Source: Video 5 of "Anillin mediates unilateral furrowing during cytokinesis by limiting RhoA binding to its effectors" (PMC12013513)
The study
The authors use live imaging of the first division of the C. elegans one-cell embryo to test what the protein anillin (ANI-1) does in the contractile ring, the actin and myosin structure that forms the cleavage furrow. They remove ANI-1 by RNAi and follow fluorescently tagged ring proteins.

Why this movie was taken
It is part of a set comparing ring proteins during furrow ingression with and without ANI-1. Left: control embryo; right: ani-1(RNAi) embryo. Both express NMY-2::mKate, the non-muscle myosin II heavy chain with a red fluorescent tag, shown in false colour (dark blue low, yellow-white high). Uncompressed embryos were imaged in 21 z-planes, 1.5 µm apart, every 15 s. A 5 µm wide equatorial slab was rotated by 90° and projected by maximum intensity, so the division plane is seen end-on. Signal weakens towards the bottom of the image, which is farther from the objective. The clock shows seconds after the onset of furrow ingression, 0 to 255 s. No scale bar is visible.

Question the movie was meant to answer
How do the amount and position of myosin II in the division plane over time compare between embryos with and without ANI-1?

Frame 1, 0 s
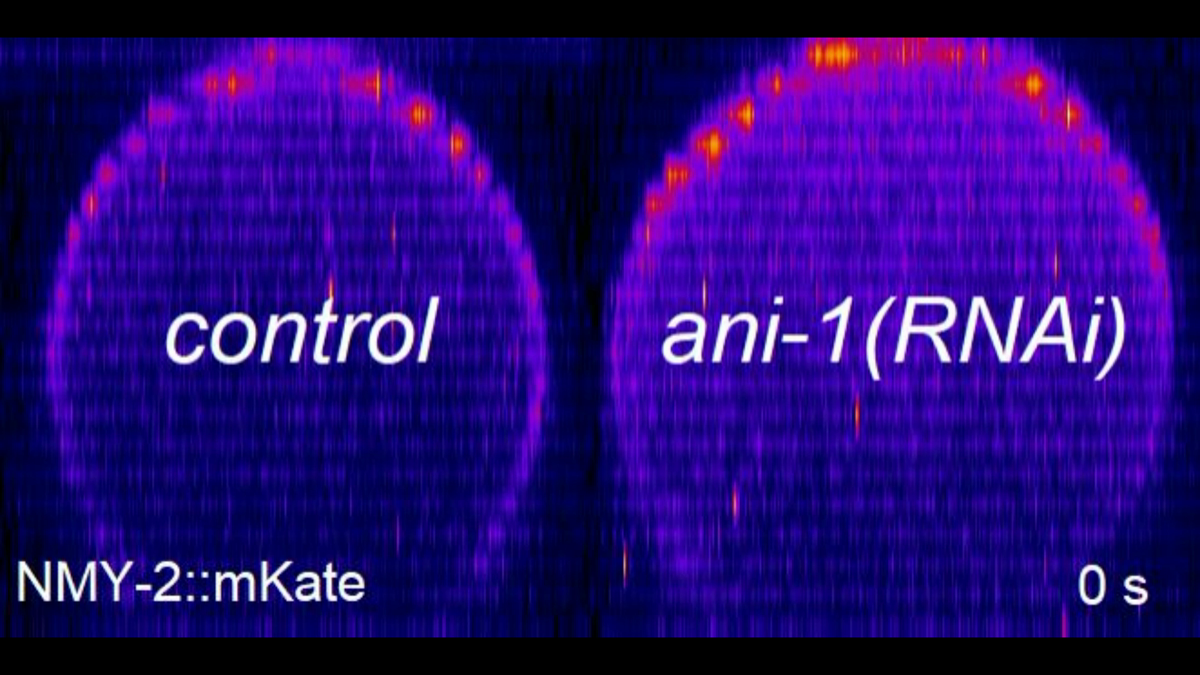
Both one-cell embryos are assembling a contractile ring at the equator, and neither has visibly constricted: in this end-on view, NMY-2 still lines a wide, rounded cortex. From other work, the anaphase spindle activates the GTPase RHO-1 at the equatorial cortex. RHO-1 turns on the formin CYK-1, which builds actin filaments, and Rho kinase, which promotes myosin activity. NMY-2 then pulls on the actin filaments, and the ring shrinks and draws the membrane inward to separate the daughter cells. ANI-1 can bind active RHO-1, actin, myosin and septins, so it could organise the ring or set how much myosin it holds. In this embryo ANI-1 is also known to help make the furrow ingress asymmetrically, from one side. Removing it tests these roles.

At this onset, myosin already sits on the cortex without ANI-1, so its initial recruitment does not strictly need the scaffold. In both embryos NMY-2 is patchy, probably clusters inherited from the earlier contractile cortex or newly gathered at the equator. The patches and cytoplasm look brighter in the ani-1(RNAi) embryo, but one pair cannot separate a depletion effect from differences in expression. The fainter far side partly reflects signal loss with depth, so it is not yet evidence of ring asymmetry.

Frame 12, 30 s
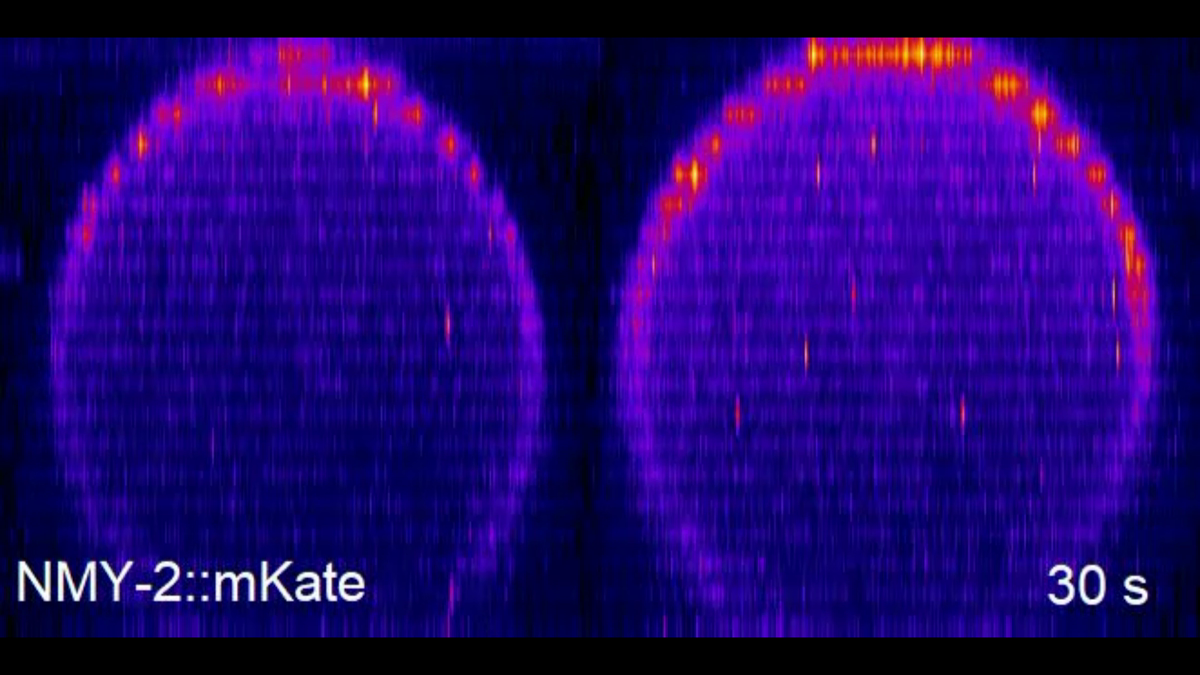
The ani-1(RNAi) embryo is loading myosin onto the equatorial cortex much faster than the control, and neither ring is closing much yet. Without ANI-1, NMY-2 patches brighten and extend farther down one flank, so cortical signal above the cytoplasm nearly doubles while the ring narrows by only about 6%. In the control, separate patches fill into a nearly continuous band on the cortex nearest the objective, but its cortical total barely changes and its ring narrows by about 3%. Myosin therefore keeps accumulating, as well as arriving, without ANI-1.

The gain is probably RHO-1-driven recruitment from the cytoplasm plus cortical flow carrying patches into the equator; an end-on slab cannot separate the two. The cytoplasm of the ani-1(RNAi) embryo dims by roughly a tenth while the control's does not, which favours recruitment over bleaching. The slow start probably reflects a ring still gathering and aligning its filaments before it shortens steadily. Clear one-sided ingression is not yet visible in the control.

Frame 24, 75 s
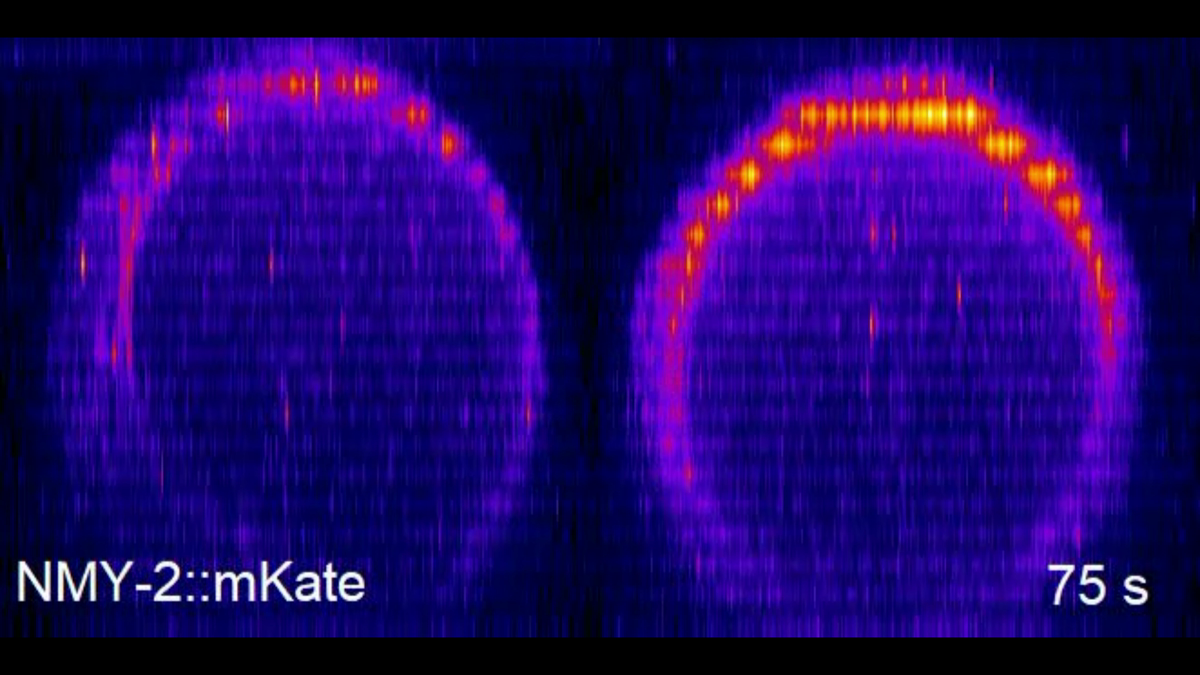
Both rings are now constricting, but with different geometry. In the control, one lateral flank leads: from about 45 s its NMY-2 line pulls away from the cell outline and straightens, while the opposite flank and near side barely move. In the ani-1(RNAi) embryo, both flanks move inward by equal amounts and the near side also leaves the surface. Since onset the control ring has narrowed by about 15% and the other by nearly 20%, so at this stage losing ANI-1 alters how ingression is distributed more than how fast the flanks close.

In this embryo, other work ties one-sided closure to a delay on the lagging side, where flow of cortex into the ring is suppressed, and anillin depletion makes closure symmetric (PMC10709429). Without ANI-1, tension may stay more even.

Myosin also diverges: near-side NMY-2 in the control brightens at 45 s, then dims, whereas in the ani-1(RNAi) embryo it rises into a thick, nearly continuous band and the ring's signal almost triples within 45 s. Expression differences alone would not explain opposite trends. ANI-1 might limit myosin recruitment or retention, though one pair cannot establish this.

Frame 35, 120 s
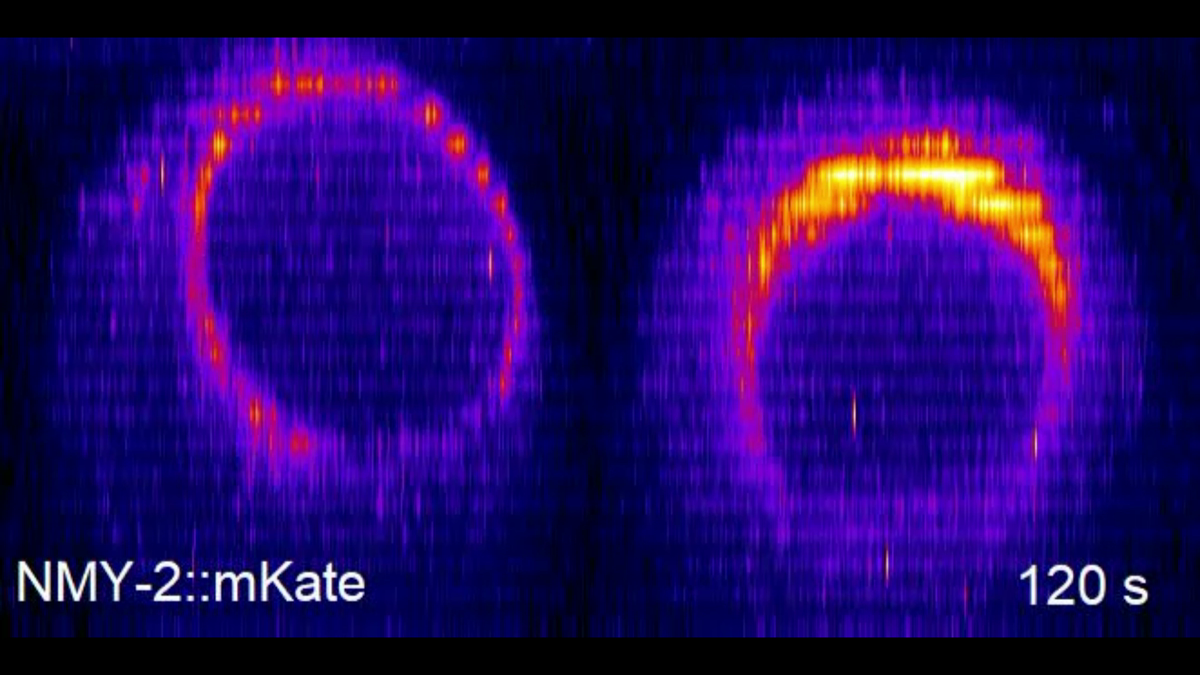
Both rings are now closing faster, and the difference in geometry is clearer. In 45 s the control narrows by about a fifth and the ani-1(RNAi) ring by just over a quarter. In the control, the leading flank sweeps inward and the far side comes up with it, while the near side and opposite flank hardly move, leaving the ring off-centre against the cortex. Without ANI-1, the near side keeps sinking away from the cell surface and the ring closes almost concentrically, so constriction itself still works.

Control NMY-2 stays in a thin line that brightens modestly along both flanks. Other work in this embryo suggests shortening alone does not concentrate ring myosin; cortex pulled into the ring does (PMC6063732), while the lagging cortex is compressed along the ring (PMC10709429). The far side's gain may partly reflect its approach to the objective. In the ani-1(RNAi) embryo, near-side patches fuse into a thick, very bright arc even while moving away from the objective, so depth cannot explain that rise. This strengthens the idea that ANI-1 limits myosin in the ring, perhaps by restraining recruitment or promoting its loss. Ring signal is now more than twice the control's, with only a modest gain in speed.

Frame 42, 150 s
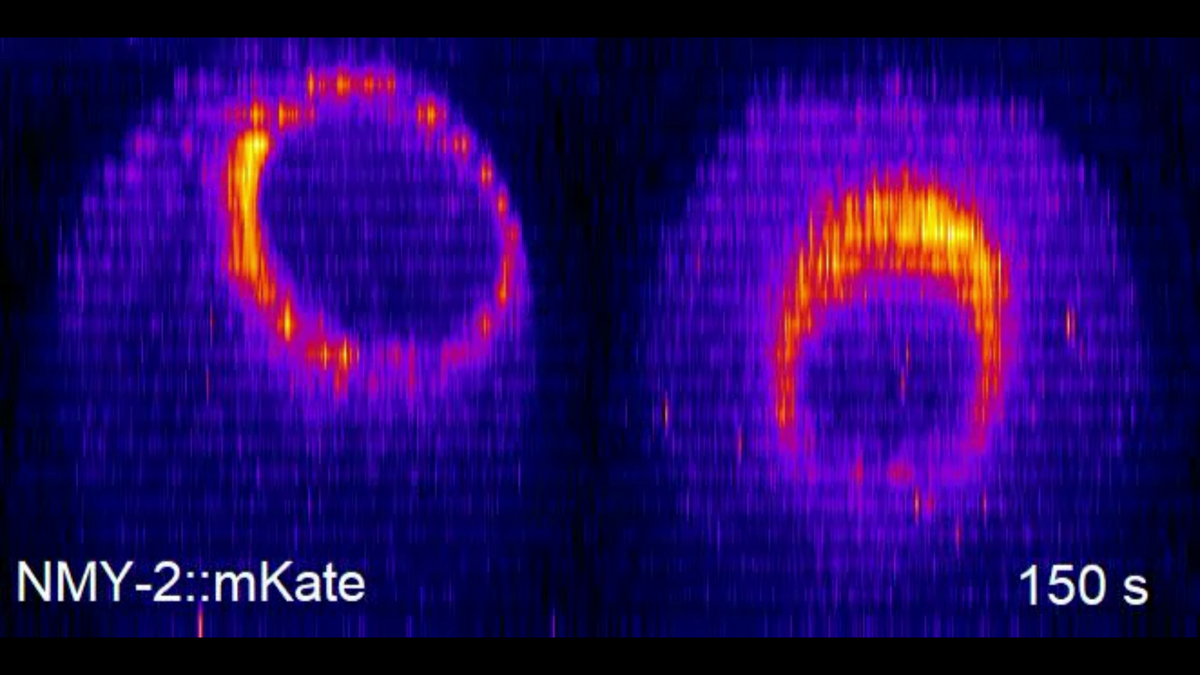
Control myosin is now concentrating where the ring moves most, while ring myosin in the ani-1(RNAi) embryo has stopped rising. In the control, NMY-2 brightens sharply along the leading flank by 135 s and forms a thick, bright arc by 150 s; the nearly stationary opposite flank and near side stay thin and beaded. The flank brightens without an obvious change in depth, so local delivery, filament compaction or both probably contribute. This fits the feedback proposed in other work, in which the ingressing edge pulls in cortex and the myosin it carries promotes further constriction (PMC6063732, PMC10709429).

Without ANI-1, the ring still closes almost concentrically but faster, narrowing by about a third against a fifth in the control; the control also closes from its far side, so its overall lag is smaller. The near-side arc spreads to nearly twice its thickness while its peak dims by about a fifth, and the flanks gain NMY-2. Total ring signal is nearly level, so this is mainly redistribution. Poor compaction or myosin retained behind the ring could broaden the arc, as could ring tilt within the slab.

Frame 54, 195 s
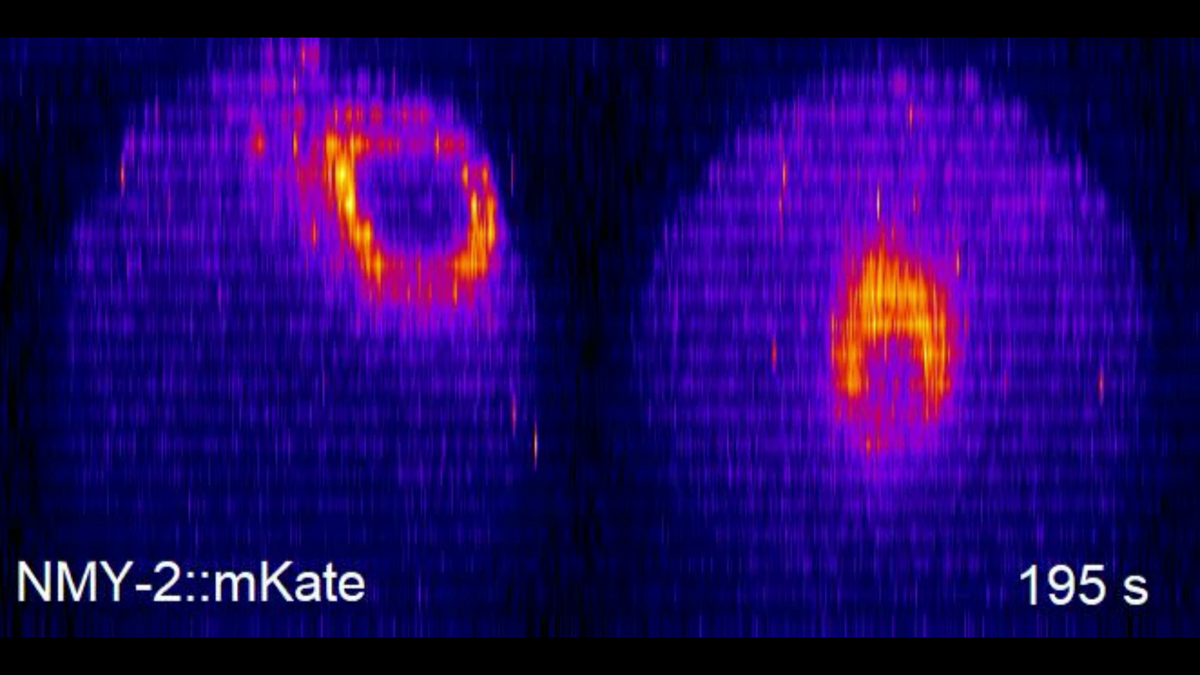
Both rings are now losing or redistributing myosin as they shrink, so ring content no longer builds up. In the control, the leading flank peaks at about 165 s, is still bright at 180 s, then thins, while NMY-2 strengthens on the lagging flank, making the ring more even; compression of the lagging cortex is a likely cause. The near side is also pulling away from the surface, but the ring remains strongly off-centre. Fainter NMY-2 trails outside the leading flank from 180 s, perhaps shed or left on newly ingressed membrane, although furrow tilt within the slab could look similar.

Without ANI-1, the whole ring now loses signal as the opening nearly closes: its total falls by about a third between 165 and 195 s, more than the small added depth explains, so net myosin loss is likely. ANI-1 is therefore probably not essential for myosin release, though release may still be less efficient.

The control narrows by nearly half and the ani-1(RNAi) ring by about 60%. Counting depth as well as width, the control keeps a fairly steady closing speed and the other slows slightly, so their absolute rates are now similar and the faster closure without ANI-1 was transient.

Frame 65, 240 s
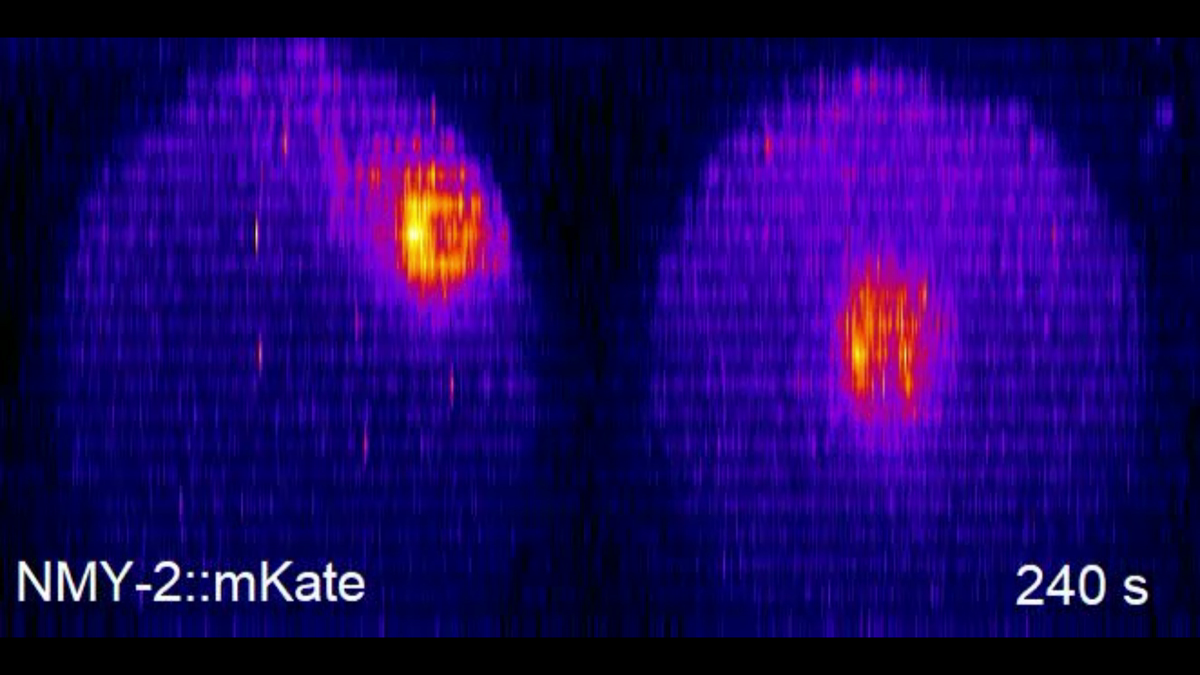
Both rings have almost closed, but the control packs its myosin together as it finishes, while the ani-1(RNAi) ring ends dimmer. In the control, the leading flank brightens again by 210 s, so the evening-out I described was temporary. That flank and the near side then do most of the closing, leaving a compact, very bright focus at 240 s against the barely moved lagging cortex. Its total signal falls by only about a tenth while the ring becomes much smaller, so NMY-2 is retained or still delivered rather than shed in step with shortening; blur between opposing sides also adds brightness once the hole is tiny. The NMY-2 trailing outside this flank disperses, which fits shedding or disassembly.

Without ANI-1, the arch narrows slowly and loses roughly another third of its signal by 225 s, then merges into a patchy remnant near the cell centre with little further loss. Its depth changes little, so this is net myosin loss, and ANI-1 seems dispensable for it. The remnant lies deeper than the control focus, but judging from how cytoplasmic signal fades with depth, that explains only part of its lower peak. Neither focus shows abscission; both probably surround the midzone microtubules.

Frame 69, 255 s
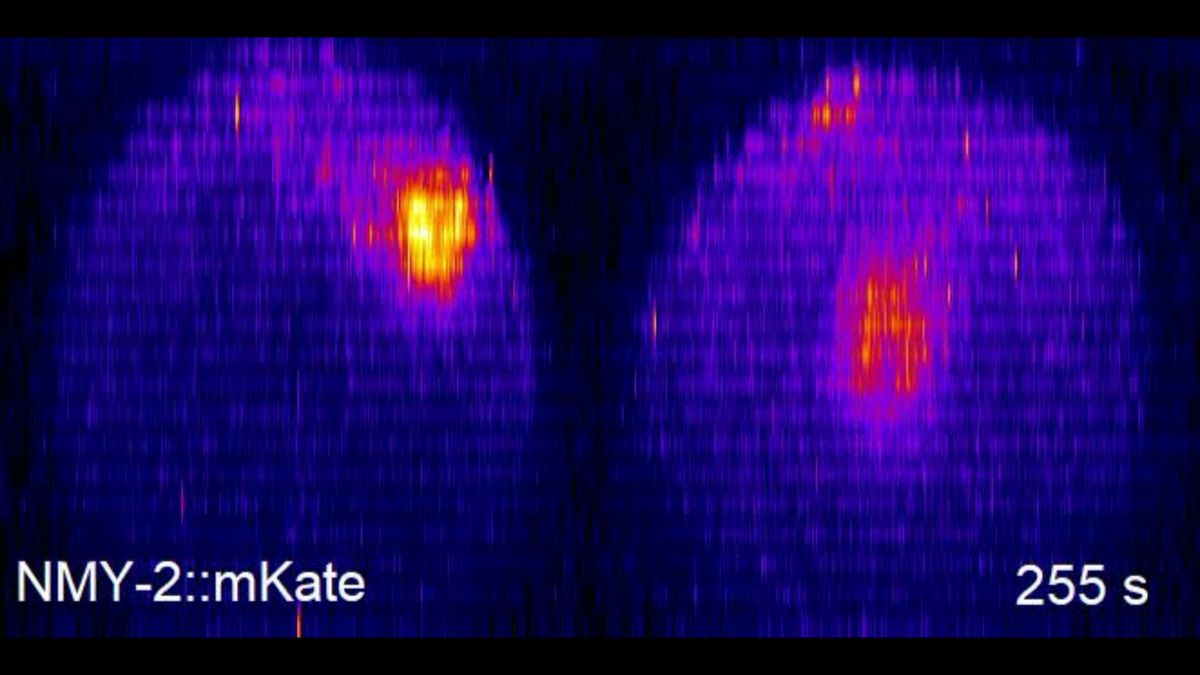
The control ring finishes closing while holding its myosin together, whereas the ani-1(RNAi) remnant spreads out. In the control, the small dim centre still enclosed by NMY-2 at 240 s fills in, leaving a smaller, brighter focus close to the lagging cortex. Its total signal hardly changes, so compaction, merging of opposing sides and overlap within the projection probably explain the brightening, with no need for new recruitment.

Without ANI-1, the central remnant also loses its dimmer core, but its peak fades and it becomes more diffuse. It has not sunk deeper, so depth cannot explain the fading. Its total falls by only about a tenth, so dispersal is a better reading than further large loss. This fits ANI-1 helping to hold NMY-2 compact late in closure, although this embryo's myosin loss began earlier and timing may contribute.

An NMY-2 patch also appears on its near-side cortex, away from the ring, perhaps renewed daughter-cell contractility; one time point cannot show whether it persists. Abscission remains unseen.

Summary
At the equator of each one-cell embryo, myosin II pulls on actin filaments to shrink a ring that draws in the membrane. From other work, RHO-1 drives this assembly, and ANI-1 can link RHO-1, actin, myosin and septins. At 0 s, NMY-2 lined a wide cortex in both embryos; by 30 s cortical NMY-2 had nearly doubled without ANI-1 but barely changed in the control, with little constriction in either. By 75 s, one control flank was leading inward, whereas the ani-1(RNAi) ring was leaving the surface on several sides. Ring myosin without ANI-1 levelled off from about 105 s and fell after 165 s. At 150 s, the control's leading flank had gained a bright myosin arc while its opposite flank stayed near the cortex. The ani-1(RNAi) ring closed almost concentrically, with a broad near-side arc. By 195 s, control myosin was more even around an off-centre ring. Both openings filled in by 255 s, leaving a compact, bright focus beside the control's cortex and a dimmer, diffuse remnant near the other cell's centre. Closure therefore proceeded after ANI-1 depletion; abscission was not seen.

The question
The movie answers partly. For position, the difference is clear in this pair: control myosin follows an off-centre ring (150 and 195 s), whereas the ani-1(RNAi) ring stays near the centre, as reported for anillin depletion elsewhere (PMC10709429). For amount, the ani-1(RNAi) ring's signal above cytoplasm is roughly four times the control's at 75 s and nearly three times at 120 s, but similar by 195 s and lower by 240 s. Its cytoplasm starts almost twice as bright, so expression may explain part of the excess; that cytoplasm dims by 75 s while the control's does not, which fits heavier recruitment. The early excess suggests that ANI-1 limits myosin accumulation. That ANI-1 helps retain or compact myosin late is weaker: in a companion movie from the study, a ring restored with full-length ANI-1 also ended dim. One embryo per condition, signal loss with depth and maximum projection prevent a firm measure of total myosin. Depletion efficiency is not shown. The timing may not generalise either, since in the study's formin and RHO-1 movies the control ring closes first.

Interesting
1. In the control, one-sided movement precedes strong myosin enrichment: the leading flank is thin at 75 s and bright by 150 s. Ingression may feed back on myosin, with something else starting the asymmetry; other work shows the moving edge pulling cortex into the ring (PMC10709429). Moderately sure of the order, unsure of the cause. Image myosin, septins and membrane together at higher speed, then locally inhibit RHO-1.

2. Without ANI-1, myosin is uneven around the ring at 75 and 150 s, yet closure is nearly concentric. Unequal myosin may not be enough for one-sided ingression if the ring is poorly coupled to the membrane. Low to moderate confidence, because the bright side faces the objective. Image embryos in varied orientations with depth correction, and measure tension by laser cutting.

3. Fainter NMY-2 trails outside the control's leading flank at 195 s. It could be shed from the ring or retained on newly ingressed membrane. Low confidence, since furrow tilt could mimic it. Photoconvert ring myosin and follow it alongside a membrane marker.

